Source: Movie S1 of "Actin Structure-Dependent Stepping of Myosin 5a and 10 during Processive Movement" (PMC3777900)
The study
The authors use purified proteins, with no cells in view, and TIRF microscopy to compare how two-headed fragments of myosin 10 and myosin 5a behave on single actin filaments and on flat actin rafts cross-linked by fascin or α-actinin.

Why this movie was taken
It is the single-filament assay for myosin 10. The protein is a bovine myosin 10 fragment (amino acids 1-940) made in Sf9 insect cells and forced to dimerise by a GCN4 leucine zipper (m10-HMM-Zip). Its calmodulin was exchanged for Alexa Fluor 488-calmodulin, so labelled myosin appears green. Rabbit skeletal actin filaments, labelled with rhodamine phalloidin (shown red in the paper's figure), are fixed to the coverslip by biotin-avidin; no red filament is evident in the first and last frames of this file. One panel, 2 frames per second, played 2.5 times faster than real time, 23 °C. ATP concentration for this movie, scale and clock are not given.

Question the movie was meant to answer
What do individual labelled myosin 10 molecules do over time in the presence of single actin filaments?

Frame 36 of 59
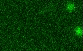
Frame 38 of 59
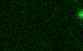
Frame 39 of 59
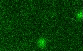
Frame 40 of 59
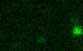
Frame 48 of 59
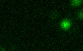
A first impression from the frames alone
Running seems to depend on the track: one path turns most landings into runs, while the busiest landing site produces none. Seen: the three strong landings on the first-leg path (frames 36-37, 40 onward, 53-55) all shift the same way along it. The upper site is visited far more often (for example frames 7, 10-14, 20, 26, 30, 35 and 47-48, all within about one spot width), but its dimers stay under about 1-2 s and none shows a directed run. Inference: landing rate and processivity are separate properties here, and the actin under the two places may differ. The running path could be two overlapped filaments, or a well-tethered one, while the hot site could be a filament end, a crossing, a loose filament or sticky glass. Other work has reported that myosin 10 can favour bundled actin, so an accidental doublet in a 'single-filament' assay would matter. The counts are small, and a brief spot about half a spot width off the path in frames 1-2 did not run.

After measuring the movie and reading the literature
Failed landings at busy site fit chance
In this short movie only one of five myosin 10 landings on one stretch of track, and none of six at the busiest spot, became a full run, which is too few to show that the track decides which molecules walk.

Myosin 10 fragments forced into pairs often land on actin and leave at once; some walk. The first reader saw one stretch of track where landings walked and a busier site where none did, and proposed that the track decides. The decisive test, actin brightness under each place, cannot be run on this movie, and there is only one single-filament movie.

The movement on the right-hand stretch is real: 3 of 3 strong landings shift the same way, well beyond fitting error. But by the paper's rule, at least 2 s and 250 nm, only 1 of 5 landings on or near it is a run. At the busy site 0 of 6 visits is a run. Five of those six lasted one or two frames, and 2 of 6 shifted about 2.5 px in the running direction in one interval, which hints at stepping but does not prove it.

Under one movement rule the places match: 3 of 6 against 3 of 5, p=1.0. Permutation over site pairs gives p=0.27 and tile heterogeneity p=0.72, though only a strong effect would be caught. Some numbers go the other way. The first reader's 3/3 against 0/6 gives p=0.012, chosen after looking; with two further landings it is 0.06. Dwell is shorter at the busy site (p=0.09). The two places together hold more movers than elsewhere, 6 of 11 against 5 of 43, although most of the latter are single-frame spots.

Figure 1A supplies the missing actin: it is this field, matched to frames 48-59, with two filaments crossing where the single long runner turns. Its first leg is on the brighter-looking filament, which continues past the busy site; it then moves on along the dimmer one without slowing. So that one run did not need the brighter filament to continue. Whether a doublet helps runs to start is untested. My registration is by eye, and the busy site lies 0.15-0.18 µm off the filament line at the panel's cropped edge, so sticky glass or unseen actin remains possible.

The paper reports that about 65% of myosin 10 landings on single filaments are abortive. None of six running then has a chance of 0.075: borderline, but not surprising. Figure 2 gives step sizes only. The raft movies showed no significant site effect in 0 of 4, with S4 borderline at p=0.052. Later papers both support and dispute bundle preference.

Conclusion: observation partly right, track interpretation unsupported; ordinary abortive binding with small counts about 75% likely.

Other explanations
1. Accidental doublet under the running path favours starting runs (about 8%). For: the first-leg filament looks brighter than the lower-left one, most near the crossing; 3 of 3 strong landings there move. Against: the same filament continues past the upper site; 1 of 1 long runner keeps its speed on the dimmer filament; directed motion also at the top and lower left. Needed test, actin intensity: cannot be run.
2. Upper site is sticky glass, loose or unseen actin, or a filament end (about 12%). For: visits centre off the visible filament, no red obvious there, dim spots, shorter dwell (p=0.09). Against: the figure panel is cropped at about row 12, exactly at the site, and 2 of 6 visits shift in the running direction. Needed test, a wider actin image: not available.
3. Label or state of the molecule, not the track (about 5%). For: the long runner is the brightest (SNR about 33), upper-site spots are dim. Against: brightness difference p=0.18, and visits shorter than one exposure also look dim.

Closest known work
Nearest: PMC3777900 (source, opened): same protein and movie, abortive landings and run fraction by actin structure; does not compare sites within a field. PMC5025751 (passages read): myosin X runs further and faster on fascin bundles (full length, mean 1.95 µm on bundles v 0.81 µm on single filaments); deliberate bundles, pooled averages. PMC5346999 (passages read): full-length myosin X runs about equally far on single filaments and filopodia (0.78 v 0.77 µm) and reviews the disagreement. Left as new: only a possible site-to-site difference along one filament, which these 11 landings do not establish. No paper on it surfaced in five searches.

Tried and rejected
Three scoring rules with Fisher tests, Monte Carlo clustering, post-hoc permutation over site pairs, tile heterogeneity with an extreme positive control: a site effect appears only under the first reader's scoring (p=0.012, or 0.06 with two more landings), and is absent under the others. Dwell (p=0.09) and brightness (p=0.18): not significant. Four raft movies: none significant, S4 borderline at 0.052. The upper-site frame-11 fit is pulled to a neighbouring spot and the frame-26 fit at the top edge is unreliable; neither is relied on. Figure 1A labels (3.8 s for about 11 frames) disagree with 2 frames/s (5.5 s), while its kymograph agrees (about 31 s for 59 frames, by eye); I used 2 frames/s, and a faster rate would make the short shifts even less like full runs.

